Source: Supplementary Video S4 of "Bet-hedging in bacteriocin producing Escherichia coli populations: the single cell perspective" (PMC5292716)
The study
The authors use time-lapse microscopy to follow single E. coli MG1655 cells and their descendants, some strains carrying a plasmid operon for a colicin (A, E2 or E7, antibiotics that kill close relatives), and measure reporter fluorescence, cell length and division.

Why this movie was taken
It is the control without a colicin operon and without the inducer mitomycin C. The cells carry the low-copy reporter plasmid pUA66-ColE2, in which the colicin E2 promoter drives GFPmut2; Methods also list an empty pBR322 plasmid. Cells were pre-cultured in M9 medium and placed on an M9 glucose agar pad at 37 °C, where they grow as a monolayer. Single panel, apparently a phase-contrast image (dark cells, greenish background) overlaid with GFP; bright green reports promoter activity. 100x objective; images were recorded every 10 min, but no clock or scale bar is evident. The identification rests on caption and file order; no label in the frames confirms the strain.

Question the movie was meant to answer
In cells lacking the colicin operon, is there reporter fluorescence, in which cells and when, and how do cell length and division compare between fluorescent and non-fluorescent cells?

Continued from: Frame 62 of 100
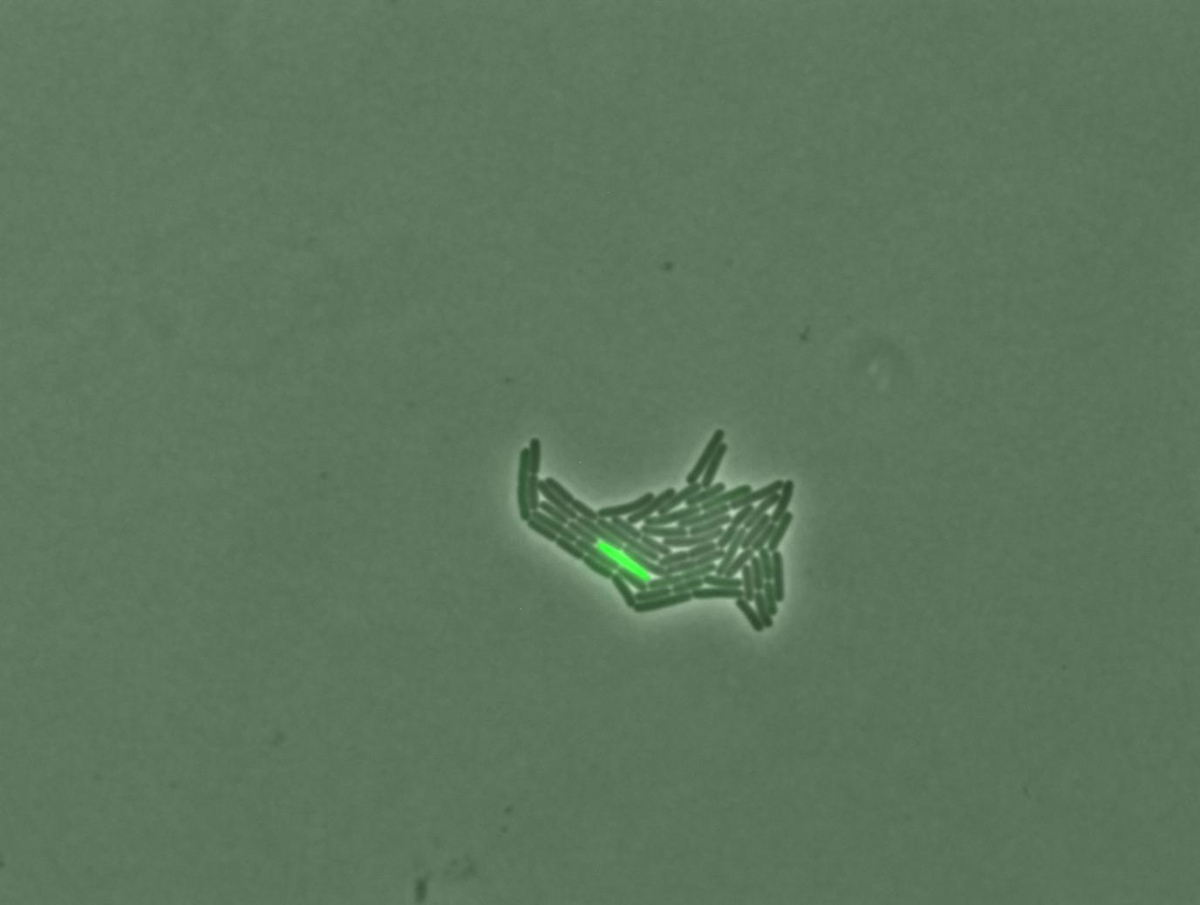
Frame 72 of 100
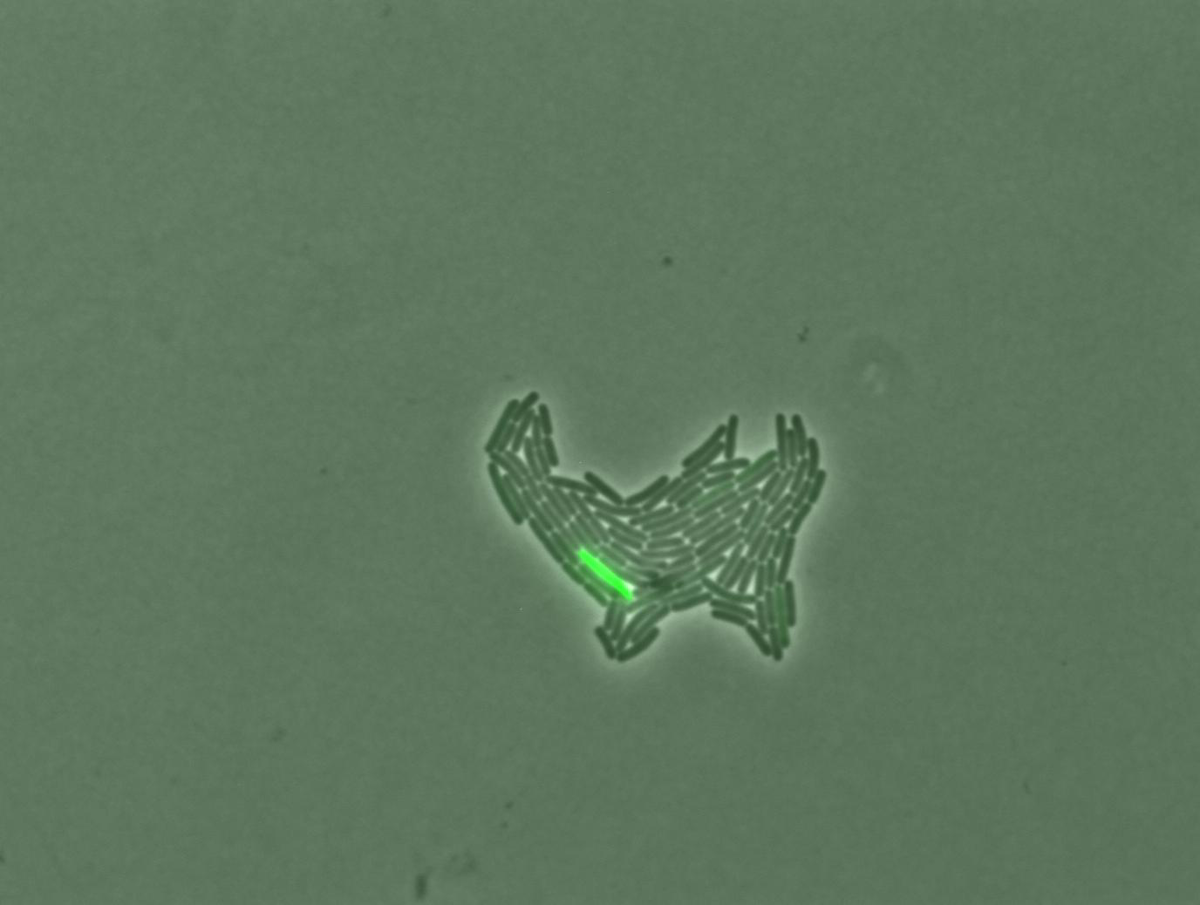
The bright cell has stayed intact and undivided with its colicin E2 promoter product still high, and its growth is clearly slower than the colony's. Over these 100 minutes it lengthened by about 15% with no visible septum, while the colony grew from about fifty cells to more than eighty. At that pace it would need some eight hours to double, against a little over two for the colony. This strengthens the view that elongation is impaired, beyond a SulA block alone; DNA damage or expression burden are candidates. Slow growth also means little dilution, so persistent GFP, a stable and saturated signal, no longer proves the promoter is still active.

Away from it, in the opposite arm, weak GFP came up over the first half hour in a short end-to-end line of cells. A division separated the line about halfway through the interval and the signal persists, so this low activity, from leakage or mild SOS induction, did not stop division. The cells remain far below the bright cell.

The buckled outer row has broken outward at its corner, and its dividing rods now form a protruding lobe. The tapered end folded into a fan as its rods divided. Beside the bright cell's inner end, a dark, blurred patch appeared within the first hour and then spread, probably where crowded cells have ridden over one another and begun leaving the monolayer.

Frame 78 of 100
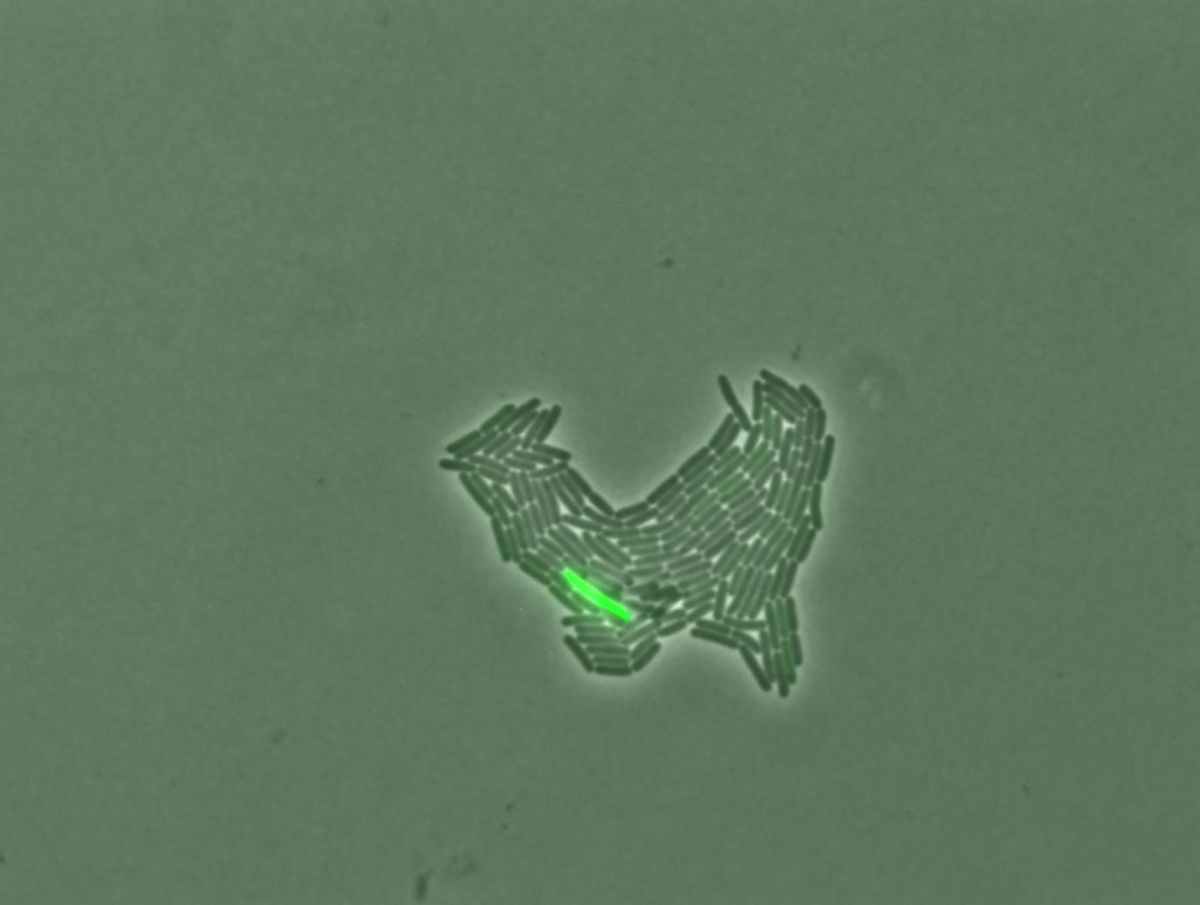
The bright cell is now elongating without dividing: it gained roughly 14% in length over this hour with no visible septum and is about twice as long as a typical neighbour. That makes it mildly filamentous and revives SulA inhibition of FtsZ as a plausible cause. Its elongation is faster than over the previous interval but still lags the colony, which rose from just over eighty cells to perhaps 120. Its GFP stays saturated, so this modest dilution can't reveal whether the promoter remains active.

The cell has bowed slightly, probably because dividing neighbours push on it, and shows no lysis. Its inner half has turned darker than its outer half in phase contrast, much like the overlapping rods next to it, so that half has probably begun to tilt out of the layer. A division at the boundary between the halves would be the alternative, but no gap between poles is resolved there.

Rods in the opposite arm keep weak GFP but remain near normal length, so low expression is compatible with continued cycling.

The protruding lobe's rods turned and slid into a compact parallel stack, while the tapered end splayed further outward. The dark patch beside the bright cell spread into distinct, overlapping rods, strengthening the case that crowding is forcing cells out of the monolayer.

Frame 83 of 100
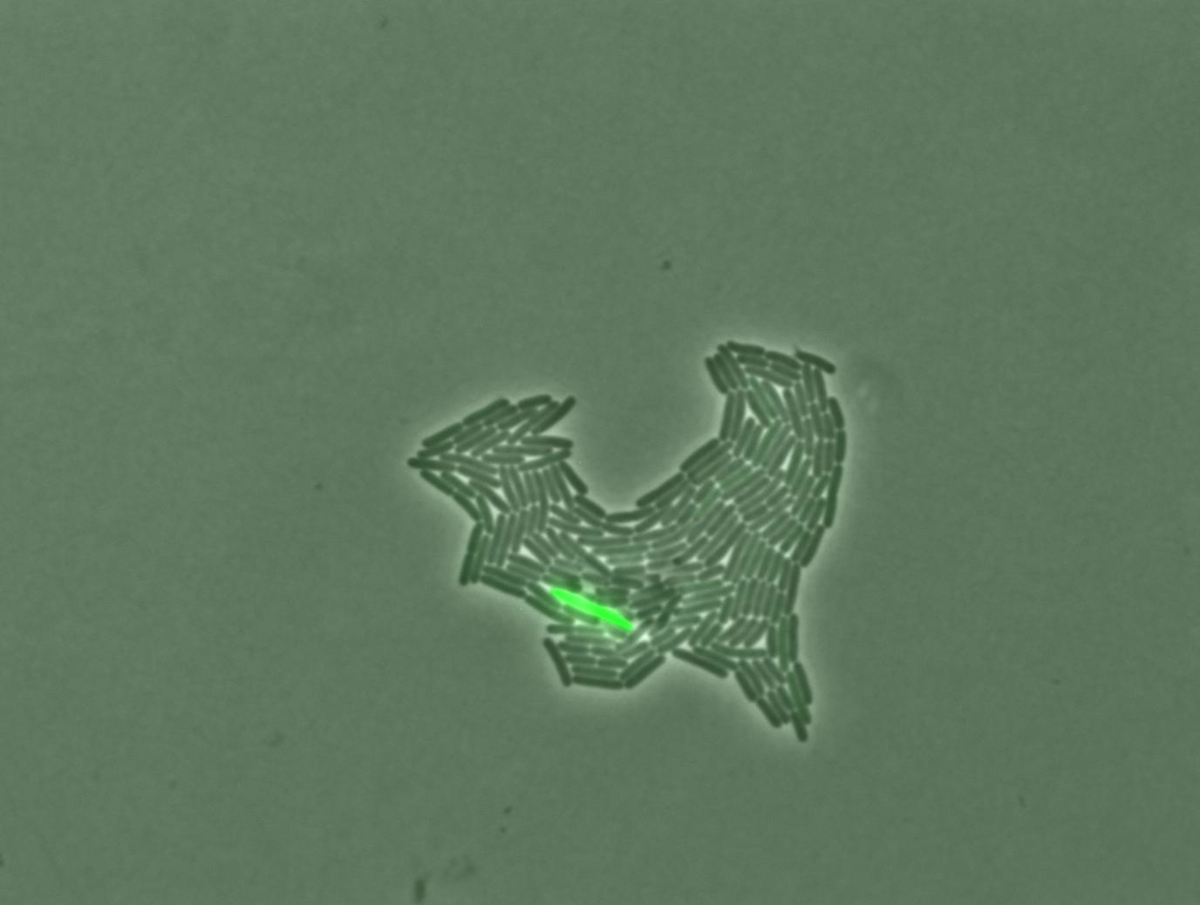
The bright cell is still elongating without a resolved division, so its mild filamentation is continuing. It gained roughly another 11% over these 50 minutes, while the colony's extent grew by perhaps a third. This fits a sustained SulA block of FtsZ combined with slowed growth, probably from DNA damage or expression burden, though neither is measured here. The cell remains intact and its GFP near saturation, and it has turned by about 10° as its neighbours grow and reorient around it.

The line of weakly fluorescent rods in the opposite arm keeps its signal, with any fading within the frame-to-frame variation, and its rods stay near normal length. Since these cells keep growing and dividing, a brief burst in an ancestor could persist only as a fading trace; continued low-level synthesis is as likely.

At that arm's inner edge, a projecting rod abruptly folded back against the group and became two short rods. Division created a hinge, and capillary attraction in the pad's water film may have drawn them in. The tapered cluster opposite pushed farther outward, and overlapping cells persist beside the bright cell, so crowding there remains unrelieved.

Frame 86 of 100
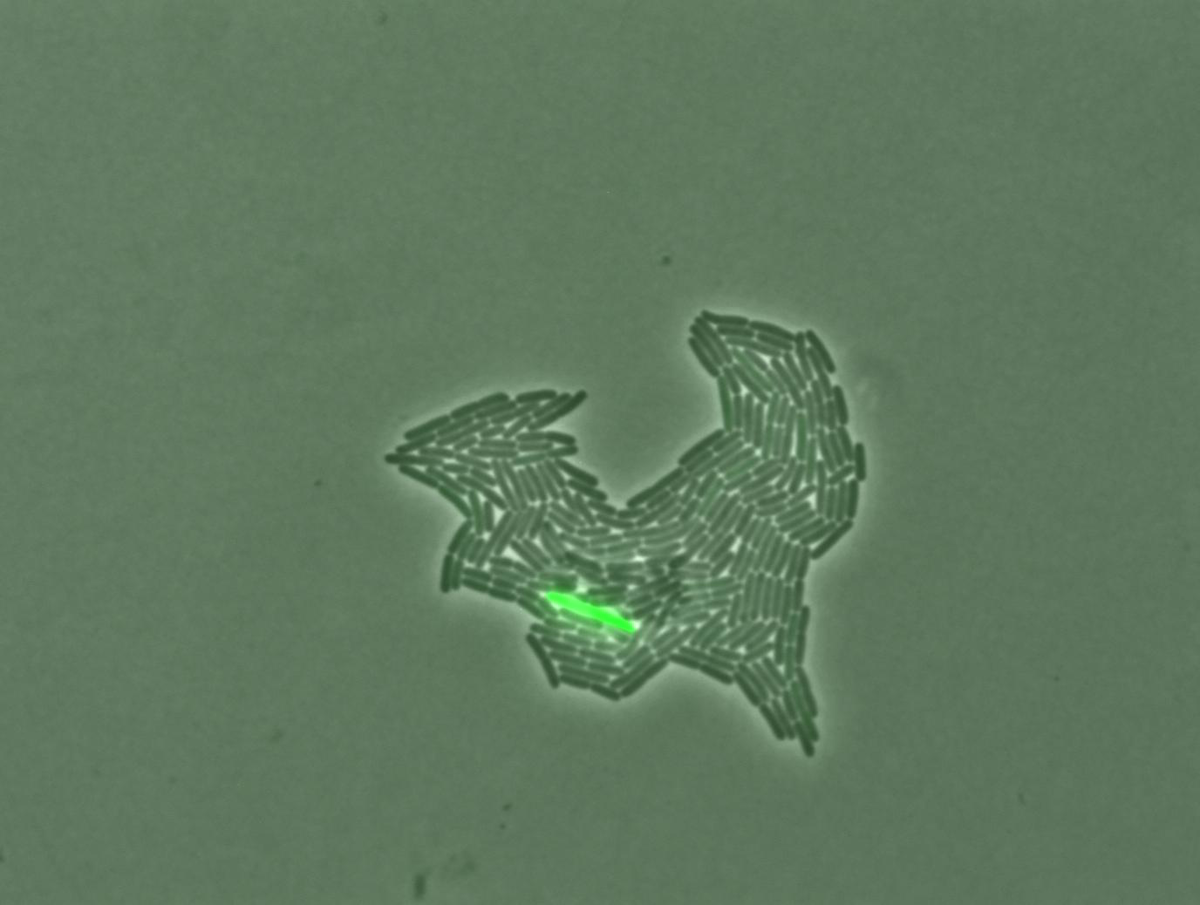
The bright cell is still lengthening without dividing: it gained roughly 5-10% over these 30 minutes and shows no clear septum. A continuing SulA block of FtsZ remains plausible, but the cell still lags the colony, whose area grew by about a fifth. It stays intact, with GFP near saturation.

Weak GFP is now visible in scattered rods of both arms, and one rod along the opposite arm's inner edge brightened over this interval. Because these rods lie well apart from the earlier weak line, low-level promoter firing or leakage probably recurs in separate cells. They remain near normal length, so weak expression does not entail filamentation here.

Growth pressure keeps breaking the colony's edge. On the outer convex flank, one rod's pole slipped out of the row, and the rod then swung to lie along the outside, relieving the crowded line. The inner bay sharpened into a notch, while the lobe beside the bright cell closed its gap and aligned more nearly with that cell.

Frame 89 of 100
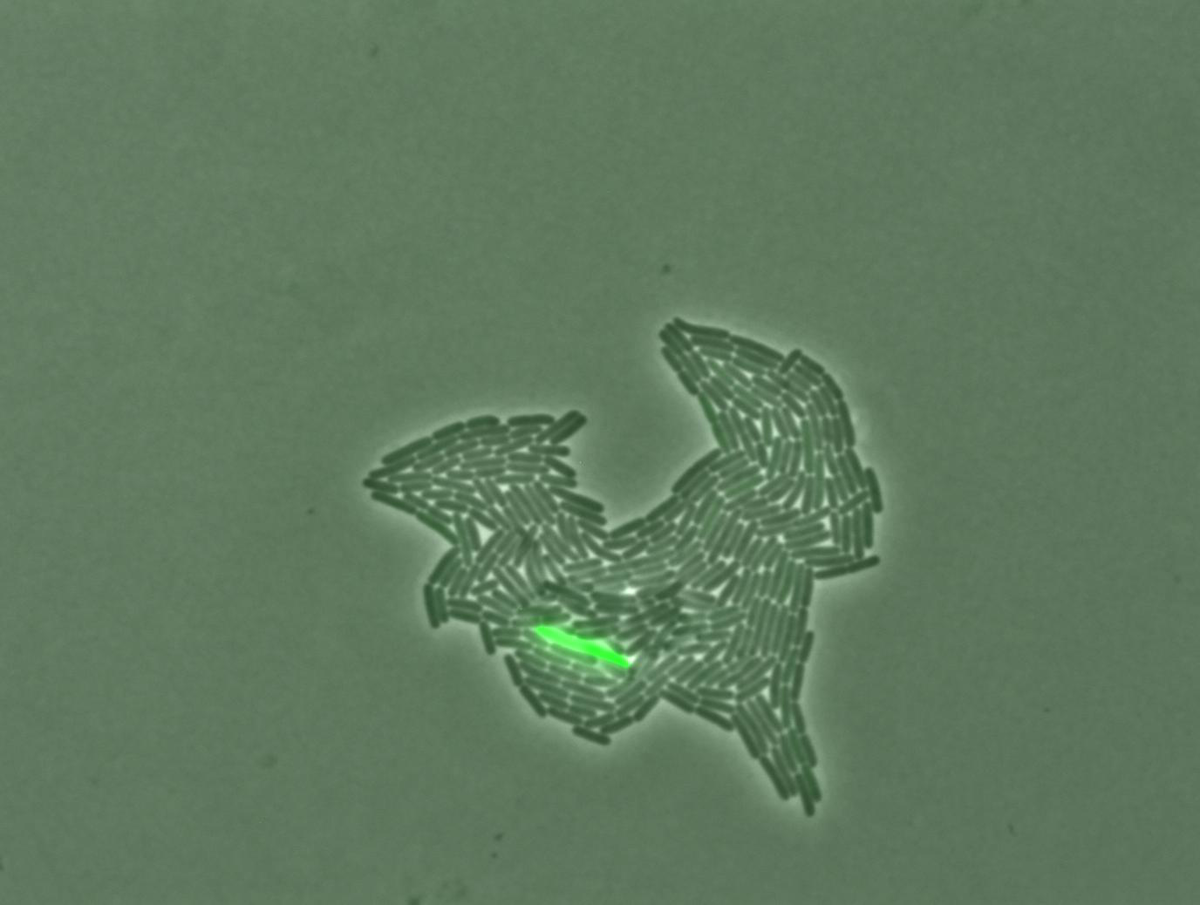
The bright cell continues its slow, undivided growth, gaining roughly another 5-8% in length over 30 minutes while the colony's extent grew by about a fifth. The same gap in growth rate, with no resolved septum, fits a continuing SulA block of FtsZ combined with impaired elongation, though neither is measured. The cell stays intact and near GFP saturation; the faint signal on its immediate neighbours is probably glare.

Weak GFP persists in scattered rods of both arms, including one on the opposite arm's inner edge, with no new strong induction or filamentation.

Growth pressure keeps pushing individual rods out of the rows. The lobe beside the bright cell rounded outward first, then one rod slipped beyond its outer edge in the last interval. A rod on the opposite arm's flank pivoted until it projected outward, and another emerged beside the bright cell's outer end. That arm's tip also curled inward over the bay, probably because its outer side lengthened faster. A new dark spot among rods in the near arm may be another overlap.

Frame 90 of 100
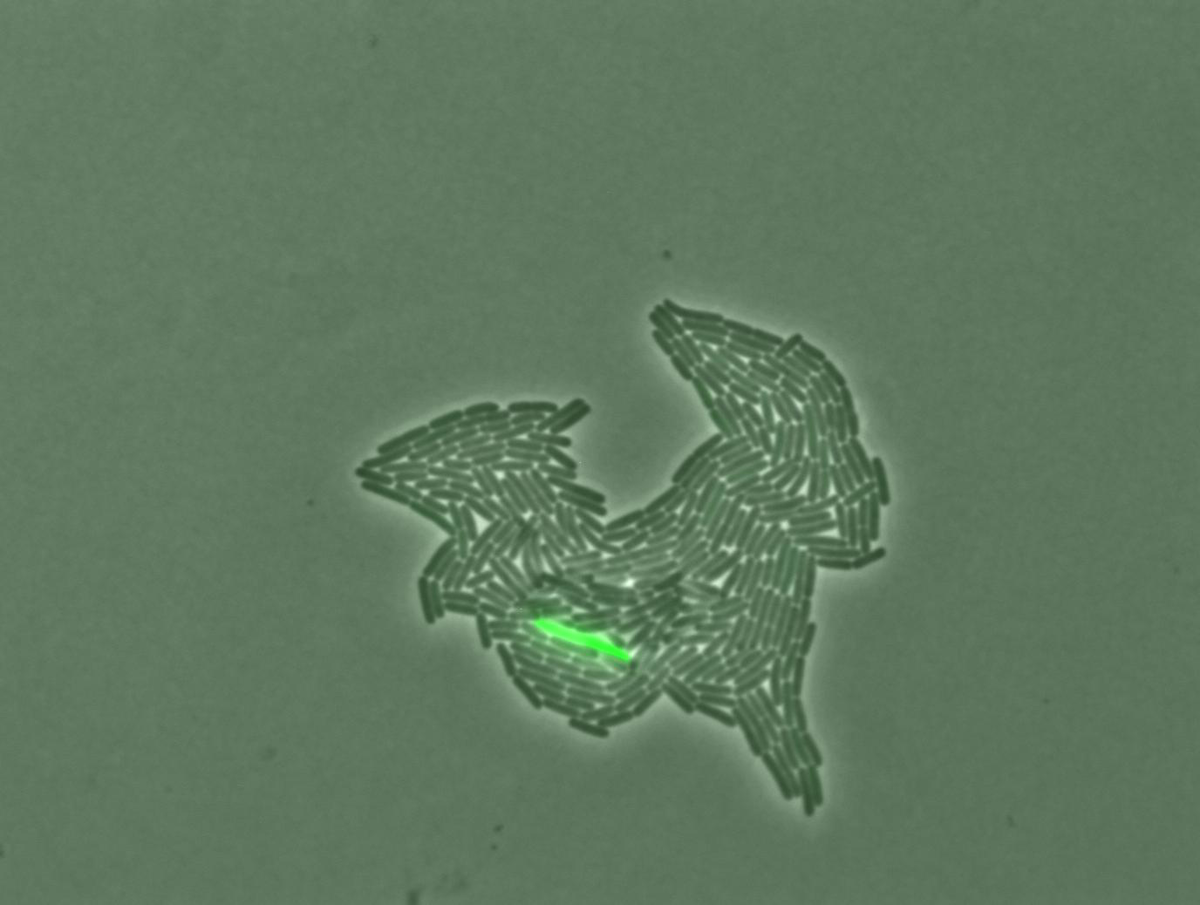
The colony is still expanding mainly by coordinated elongation of its dim cells, while the bright cell did not measurably lengthen over these 10 minutes. That is too short to call an arrest, given its slow gain of a few percent per half hour, but it keeps the gap with the colony. No septum is resolved, so a SulA block remains plausible but unproven, and the intact cell's saturated GFP cannot show whether the colicin E2 promoter is still firing.

With the shift of the whole field discounted, all three projecting ends moved outward, by up to about a cell width. The opposite arm's tip also advanced farther over the bay, which fits continued faster lengthening along its outer side. On that arm's flank, a long straight rod at the lower corner kinked near its middle and now looks like two short rods, probably through division followed by hinging at the new poles.

Weak GFP persists in the rod on that arm's inner edge, with no new strong induction.

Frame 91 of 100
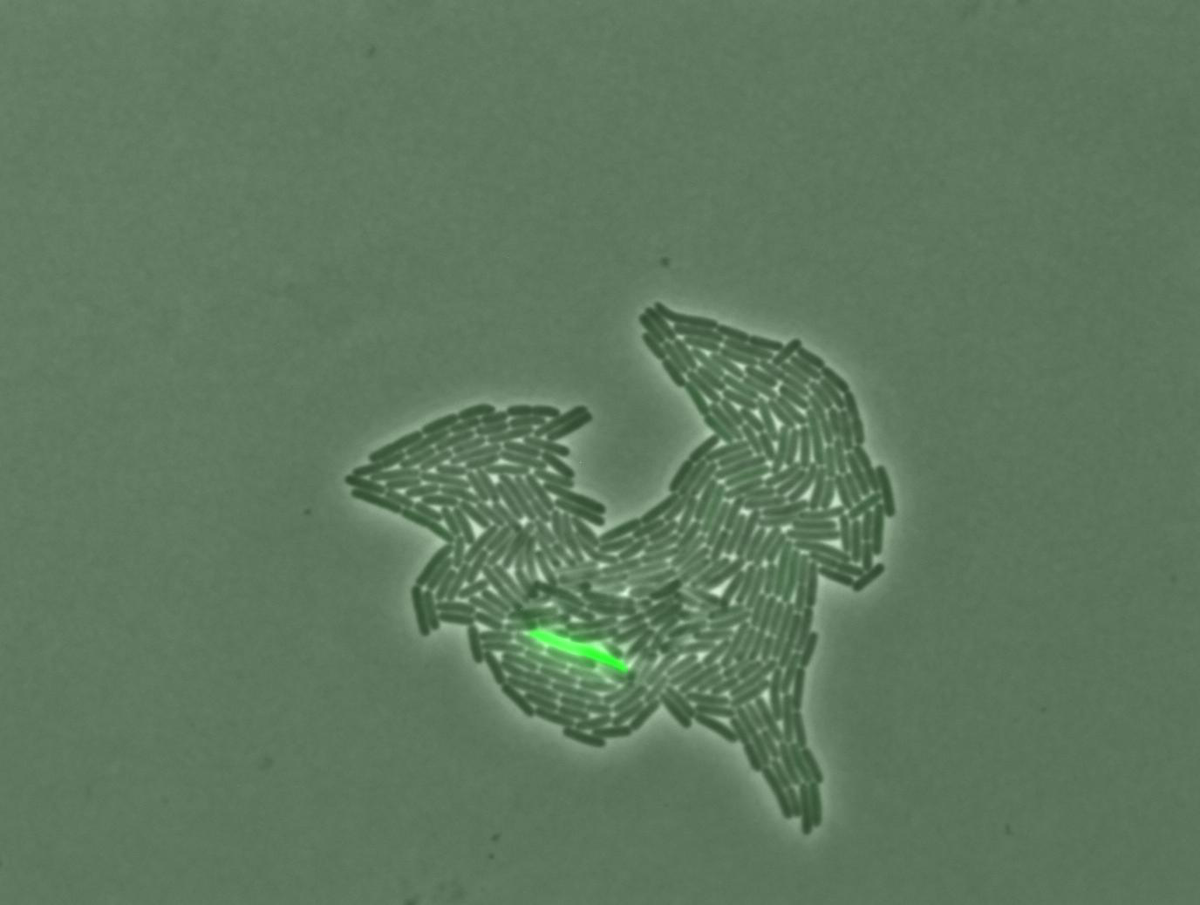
The colony keeps spreading through growth of its dim cells, and the bright cell again shows little or no growth. It lengthened by at most a few percent over these 10 minutes, about the limit of measurement. No septum is resolved, and the cell stays intact with GFP near saturation, so a SulA division block remains plausible but untested.

Relative to the bright cell, all three projecting ends moved outward, and the opposite arm's tip reached farther over the bay, continuing its curl. At that arm's lower corner, the two short rods formed last time now meet at a sharper angle, and their junction has pushed outward. This supports the reading of a recent division site acting as a hinge that buckles under growth pressure.

Beside the overlapping rods, one gap between cells narrowed while another widened, so packing is still being rearranged inside the colony.

Weak GFP persists in scattered rods of near-normal length, with no new strong induction.

